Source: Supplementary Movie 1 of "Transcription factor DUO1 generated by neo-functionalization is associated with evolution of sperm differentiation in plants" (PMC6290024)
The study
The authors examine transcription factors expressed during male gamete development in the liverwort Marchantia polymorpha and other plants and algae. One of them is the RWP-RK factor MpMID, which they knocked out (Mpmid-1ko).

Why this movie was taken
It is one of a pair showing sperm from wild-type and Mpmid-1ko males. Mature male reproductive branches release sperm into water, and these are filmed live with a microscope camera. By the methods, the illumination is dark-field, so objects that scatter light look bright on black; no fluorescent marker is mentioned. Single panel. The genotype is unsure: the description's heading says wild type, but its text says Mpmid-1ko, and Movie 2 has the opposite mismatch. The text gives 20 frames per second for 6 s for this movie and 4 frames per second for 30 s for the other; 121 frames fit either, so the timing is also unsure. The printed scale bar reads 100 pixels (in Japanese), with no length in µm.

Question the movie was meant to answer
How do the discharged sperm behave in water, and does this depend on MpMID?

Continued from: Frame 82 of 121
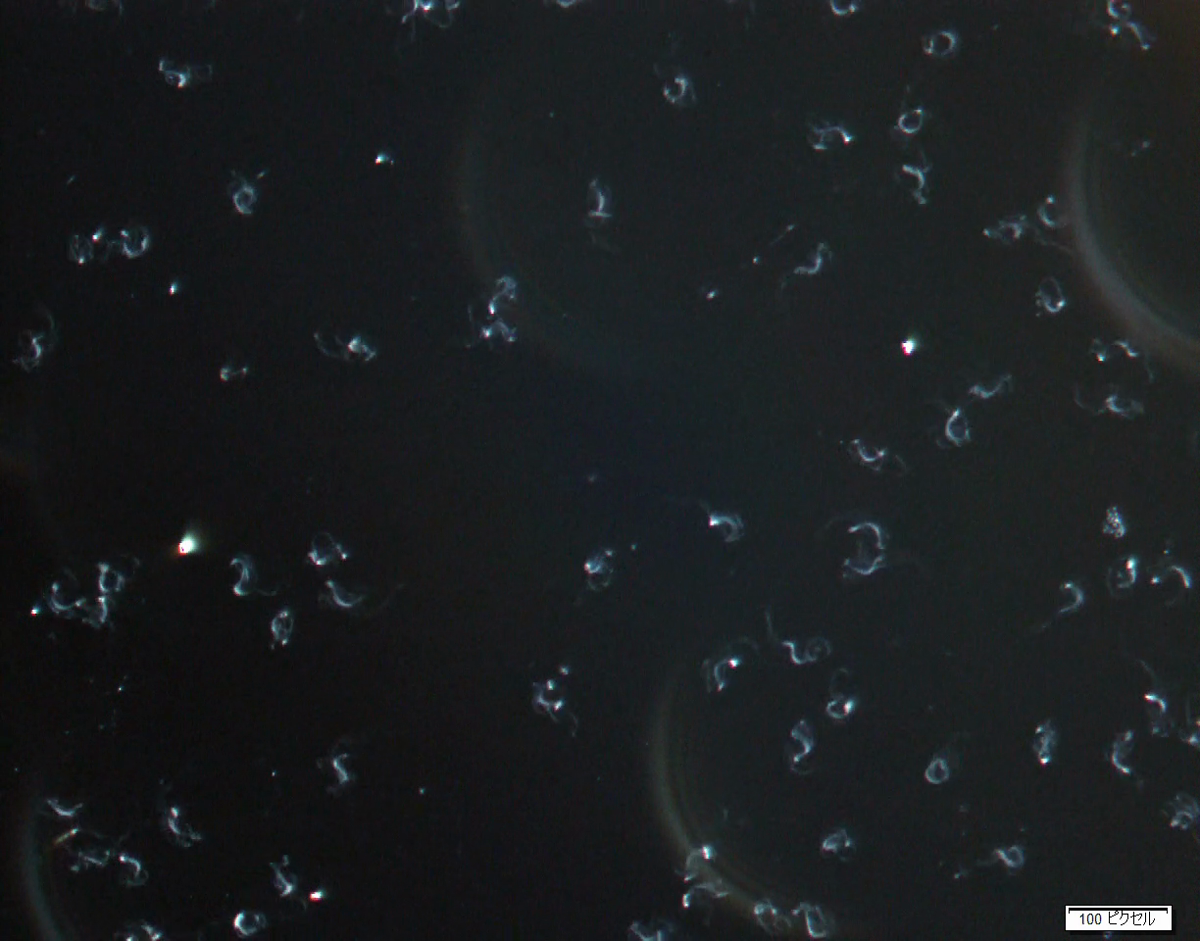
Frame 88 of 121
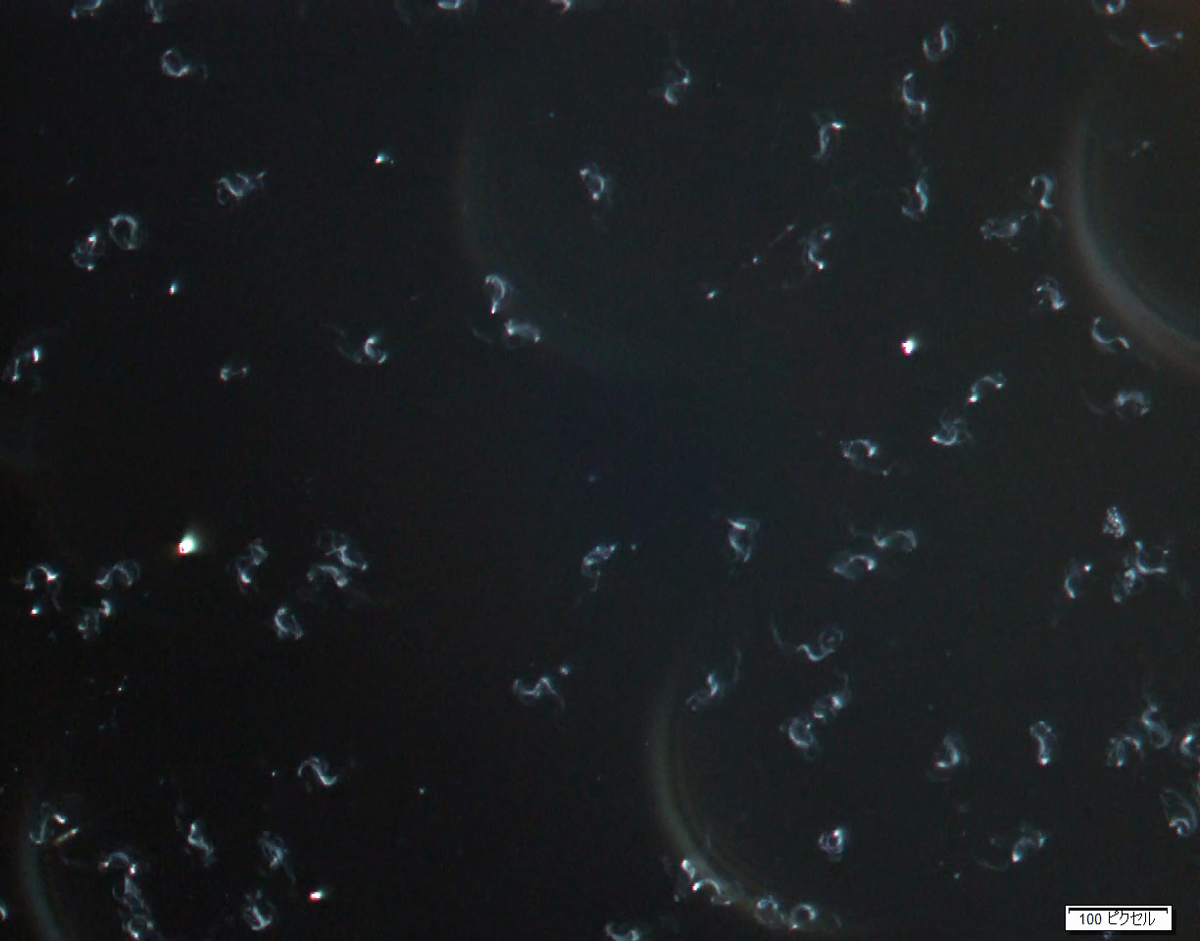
Changes in heading again divide the thrust. One sperm begins lengthwise as an S with its filament behind, folds through a hook into a crosswise arc, then continues on the new heading, gaining about half a body length. Its filament ends on the side away from the advance, so the turn apparently redirects propulsion and does not merely tip a coil in place; uneven flagellar beating or interaction with the glass could cause it.

The group of three near the brightest fixed spot opens progressively into distinct sperm, each still changing outline. Any flagellar tangling there was reversible. The stacked facing arcs also slide past one another and separate diagonally, whereas two other pairs close into overlap, one of them beside the granular clump.

The non-rolling cell advances nearly half a body length and so closes a loop: it is back almost exactly where it was about 67 frames ago, having circled a path roughly one and a half body lengths across with its S, loop and trailing filament unchanged. In mouse sperm, cells that stop rolling likewise swim in circles set by the asymmetry of their flagellar beat (PMC4354980), so this one probably lacks roll, not drive. No common heading emerges, and the genotype remains unresolved.

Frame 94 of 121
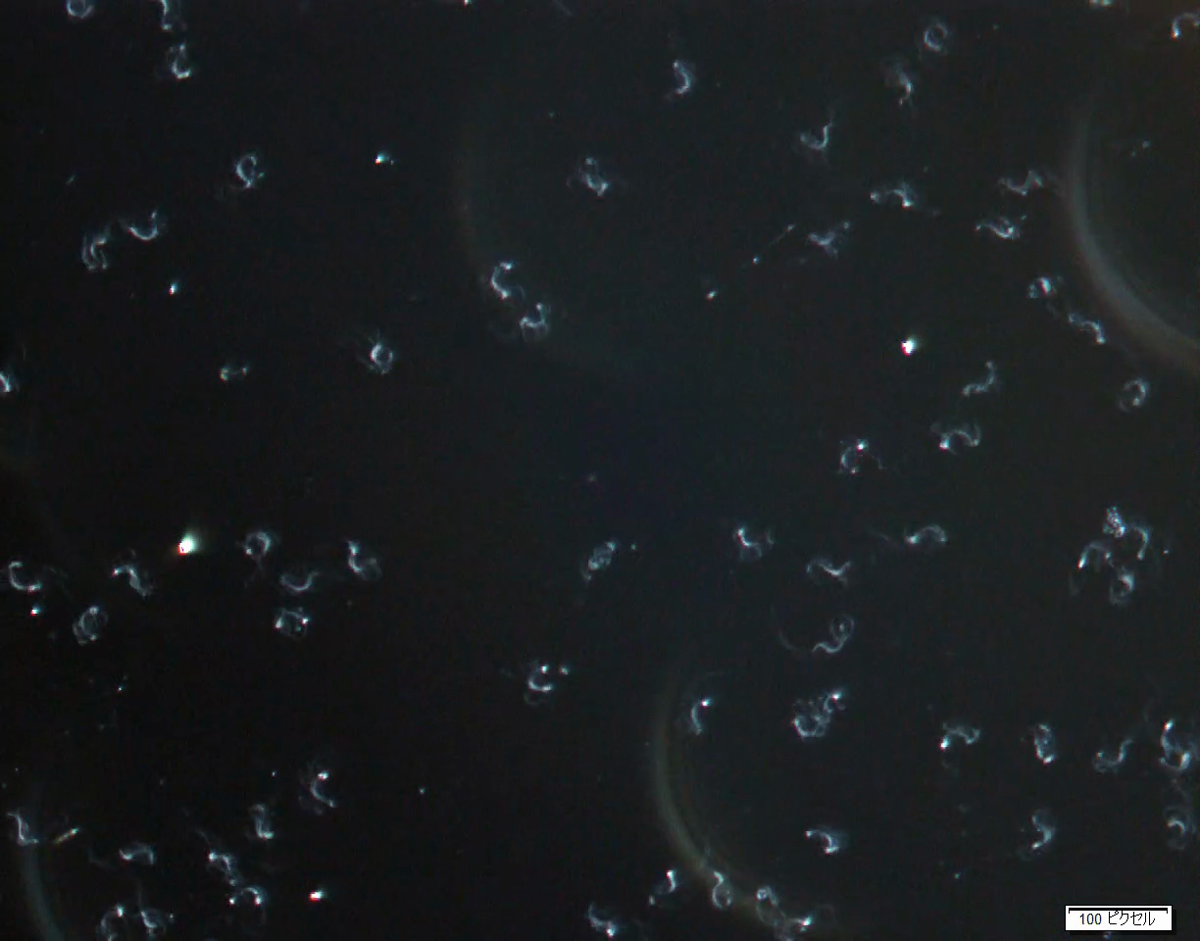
Sperm again separate by their own propulsion. The two that had been stacked as facing arcs move apart in opposite directions, each by roughly half a body length or more. The gap opens in small steps while both bodies roll, and one trails a filament back toward its former partner. Opposite headings rule out drift, and the absence of a visible pause or recoil suggests nothing was holding them.

Elsewhere, one overlapping pair opens into two distinct cells, while two neighbours close into a compact knot almost at once and then stay joined as their outlines change. That persistence fits light entanglement better than crossing at different depths. The pair beside the granular clump spreads apart, leaving one sperm against the clump as a third approaches.

The non-rolling cell advances about half a body length along its curve with its S and loop kept and its thin filament bowed behind it, starting a second loop beside the first. Genotype remains unresolved.

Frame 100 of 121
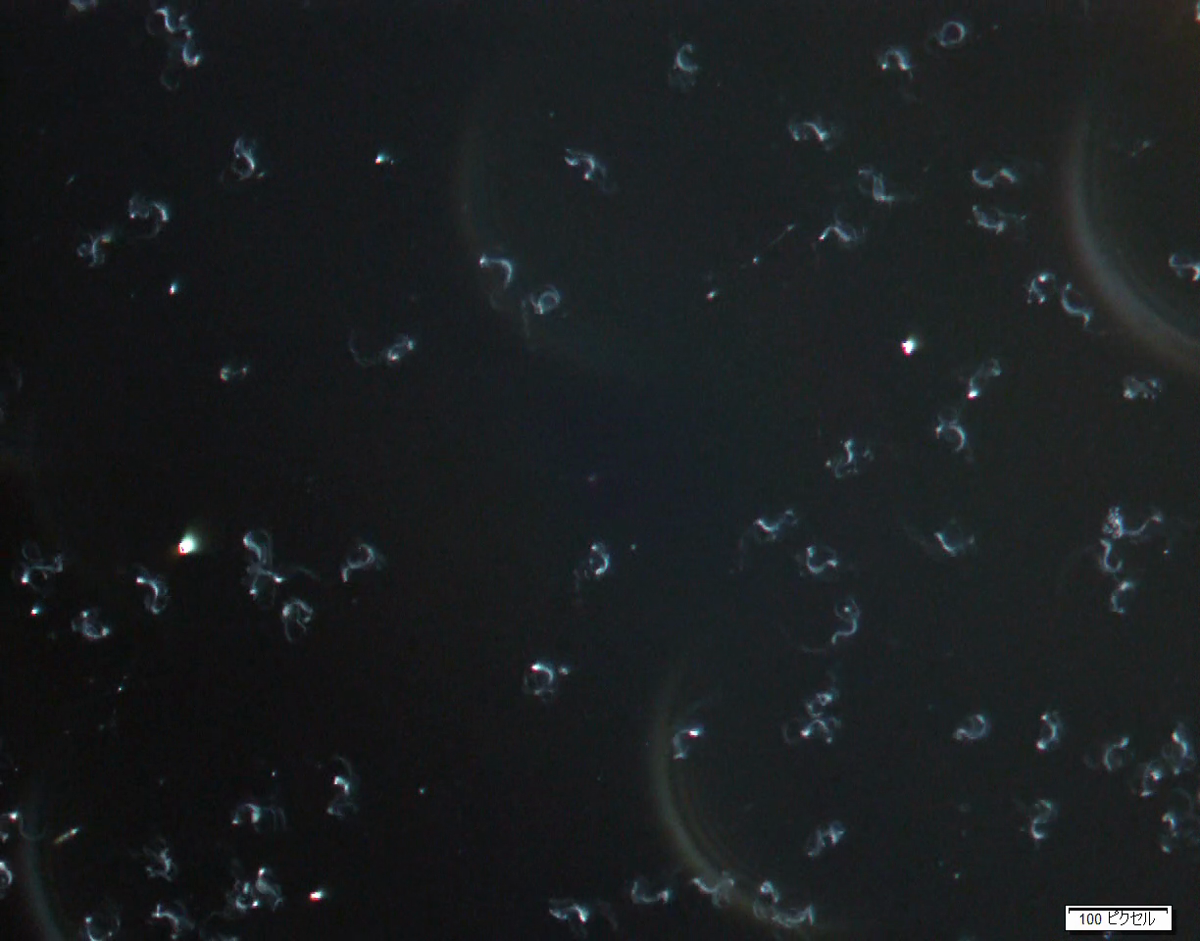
A sperm that first lies as a ring now reorients and then swims. Its outline opens almost in place, exposing a long filament on one side, and over the last few frames the body advances about half a body length the opposite way. This order suggests that a coil seen end-on tips until its thrust lies along the glass, with the flagellum swept behind; a change in beating could contribute.

Beside the brightest fixed spot, an arc-shaped sperm swims into a neighbour, its filament trailing away from the contact, and ends overlapping it. The compact pair noted before loosens into two stacked bodies without parting, which still favours light entanglement.

The non-rolling cell advances more than half a body length, its heading swinging from crosswise toward lengthwise with its S, loop and bowed filament intact. The whole cell pivots as one rigid figure while it travels, as expected if it circles with one face held toward the glass. The genotype remains unresolved.

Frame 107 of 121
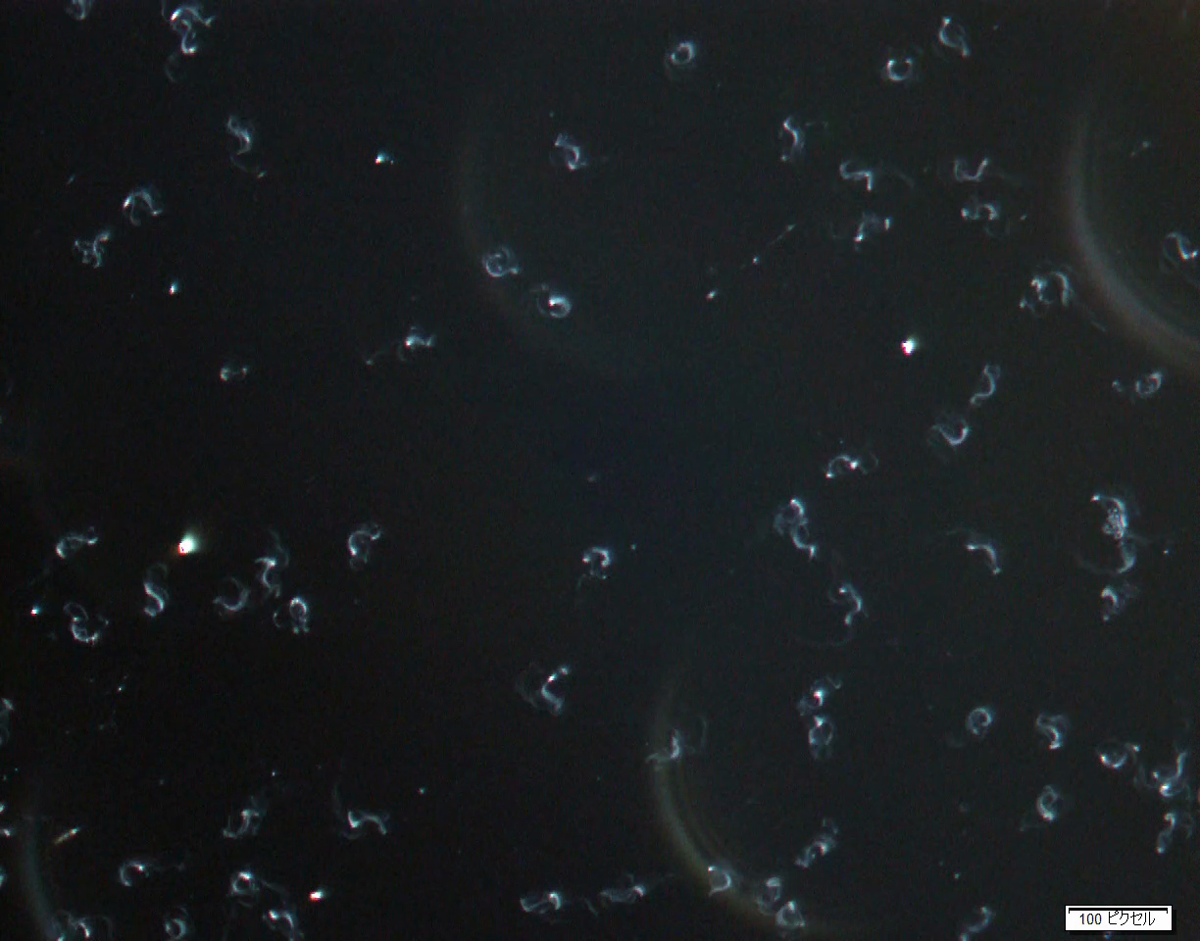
Sperm still turn as they swim, and one gives a clean example of roll combined with directed thrust. It passes from a shallow crescent through an S to an arched hook while advancing in small steps, about half a body length or more, its filament always behind. Another drops from lengthwise to crosswise as it moves on, its filament still pointing back along the earlier course, as a flagellum swept behind a turning body should.

The overlapping pair beside the brightest fixed spot opens into separate cells, so that contact was reversible too. Two other pairs close up, in one case with the approaching cell trailing a filament. At the granular clump, a sperm swings from its side to its far edge while the clump stays put: the cell pivots there, perhaps lightly caught, without moving it.

The non-rolling cell advances more than half a body length, keeping its S, loop and curved trailing filament, and so covers ground as well as its rolling neighbours while bending to the same side as before. The genotype remains unresolved.

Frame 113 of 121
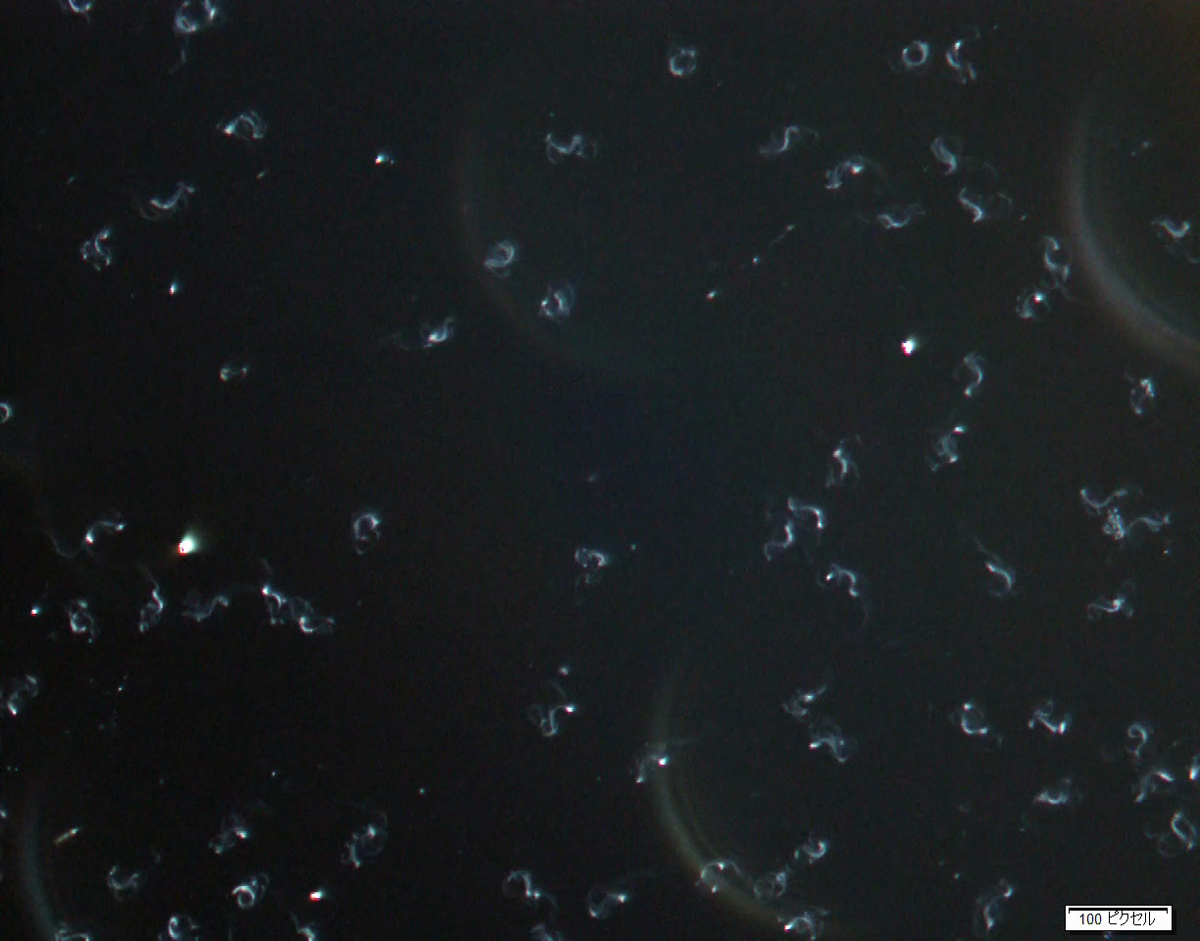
Two sperm now work against the granular clump and fail to shift it. Lying above and below it at first, they swing round until one extends from each side, their inner ends still at the clump, which stays in place. Pivoting like this favours light attachment of both cells over mere crossing; the clump may be sticky residue fixed to the glass.

A free sperm nearby shows the contrast. It passes from a crosswise hook through a loop to a lengthwise S, gaining about half a body length while its filament stays behind, so rolling and reorientation again accompany thrust. Another advances similarly toward the brightest fixed spot, trailing its filament.

An overlapping pair crosses as an X, then opens into two neighbouring arcs, and a stacked pair slides apart diagonally, while two cells below the brightest spot close nearly end to end. The non-rolling cell, its arch and long filament kept, advances more than half a body length round its second loop. The genotype remains unresolved.

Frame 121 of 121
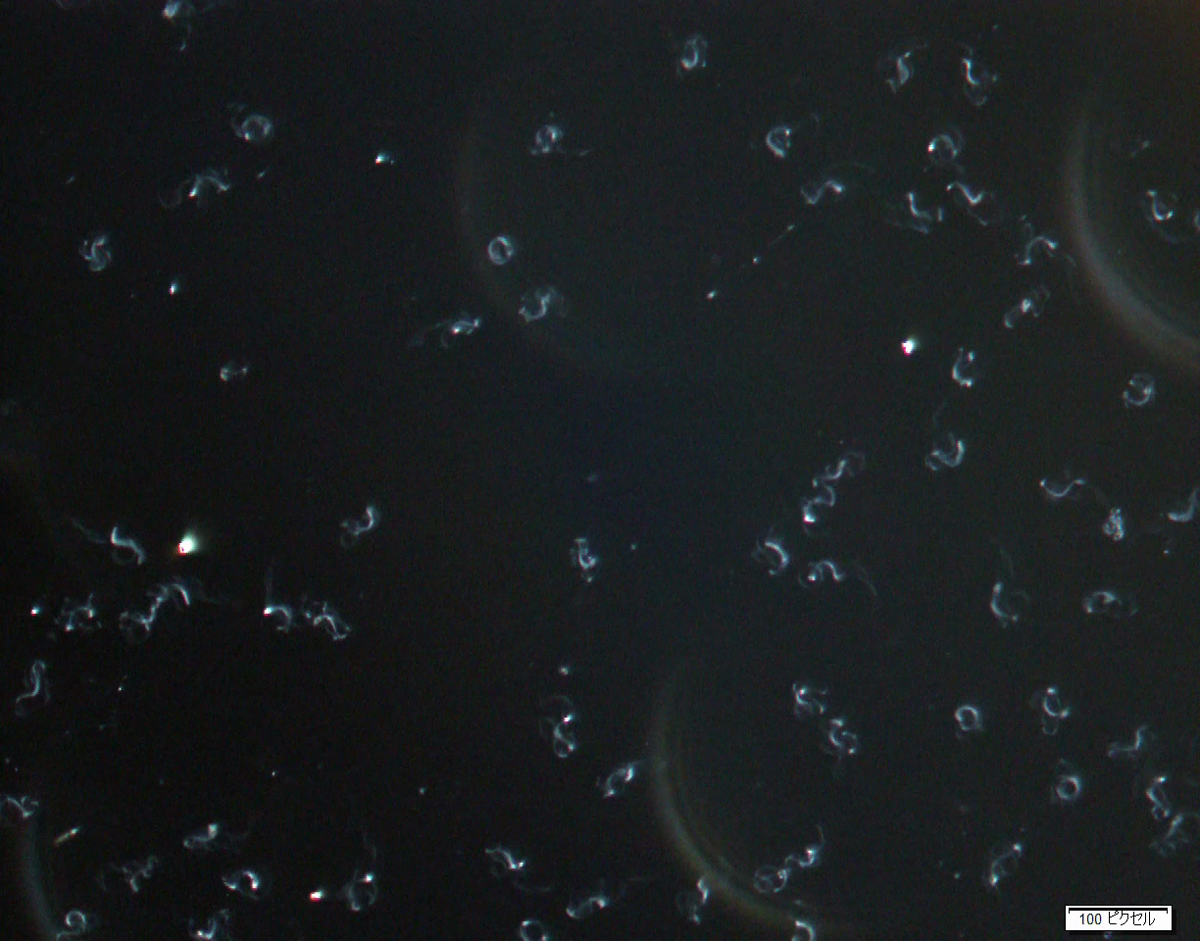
Sperm thrust now carries both cells off the granular clump. They leave in opposite directions in small steps, each by roughly half a body length or more. One trails a filament back toward the clump, which stays fixed. The attachment I inferred was therefore weak and short-lived, if it was more than contact.

A free sperm also advances about half a body length, its outline passing from S to hook with its filament behind, while another tips into a ring almost in place. Two stacked neighbours separate, and one joins the sperm beyond it almost end to end. The non-rolling cell advances another half body length with its arch and long filament kept, still bending the same way.

To the end, then, this male's sperm are coiled and motile, most rolling as they go and at least one circling without rolling, with no shared heading. If they are Mpmid-1ko, MpMID is dispensable for basic motility; if wild type, they are only the reference. The movie alone cannot tell, nor test fertilization.

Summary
Marchantia sperm are coiled, biflagellate cells that must swim through water to an egg. Dynein-driven flagellar beating is known to power them; here it probably rolls their stiff bodies while pushing them forward. Times below assume 20 or 4 frames per second respectively.

The sperm are already free and dispersed at the start. By frame 8 (0.35 or 1.75 s) they are turning and shifting in unrelated directions while bright spots and a granular clump stay fixed. Progress continues in small steps, typically just under half a body length in six frames, often with a filament, probably a flagellum, trailing. One sperm does not roll: it keeps its S-shaped, looped outline and swims round a closed loop between about frames 21 and 88 (roughly 3.4 or 17 s), then starts another. Neighbours move apart in opposite directions at frames 55–61 (2.7–3.0 or 13.5–15 s) and 88–94 (4.35–4.65 or 21.75–23.25 s). Most contacts followed came apart, including two cells leaving the clump by frame 121 (6 or 30 s). By then the sperm are widely rearranged, still active, with no shared heading.

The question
Discharged sperm from this male clearly swim: outlines change by frame 8, neighbours advance in opposite directions at frames 55 and 94, and filaments trail the advancing cells at frames 76–82. Fixed objects exclude flow or stage drift as the cause. Motion combines rolling, turning and slow progress through frame 121.

Dependence on MpMID is partly answered. This movie alone is ambiguous, because its genotype label is contradictory. Its companion, however, also contains many sperm swimming along straight or circular paths, beside still cells and clumps. If one movie of the pair is Mpmid-1ko, as described, then sperm lacking MpMID are released, elongated and motile whichever label is right. A subtler defect cannot be judged: moving cells advance a similar distance per frame in both movies, but the stated frame rates differ fivefold and their assignment is uncertain, so real speeds cannot be compared. Fertilization is untested.

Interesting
First, rolling and progress can be separated. The non-rolling sperm travelled about 3 image pixels per frame for most of the movie, slowing to about half that at frames 38–50, and covered ground as well as typical rolling neighbours, but in circles about one and a half body lengths wide. In mouse sperm, rolling averages out an asymmetric beat and non-rolling cells circle (PMC4354980); the same may hold here, with the glass perhaps suppressing roll. The path is clear, the cause a guess. High-speed, three-dimensional imaging in deep and shallow chambers would test it.

Second, drive or freedom still differs between cells. One sperm in the same area changed outline almost on the spot for more than 60 frames. Light attachment, an end-on coil or low ATP could explain it; viability and mitochondrial-potential dyes would help. Confidence is moderate for the difference, low for its cause.

Third, sperm meet and part readily, and two pivoted at the clump before leaving (frames 107–121). The one stalled at the brightest spot also turned and swam away by frame 71. This suggests hindrance or weak, reversible adhesion, which might limit clumping after release. Confidence is low, since depth is unresolved. Contact lifetimes in confocal movies, with cell density and surface coating varied, would test it.

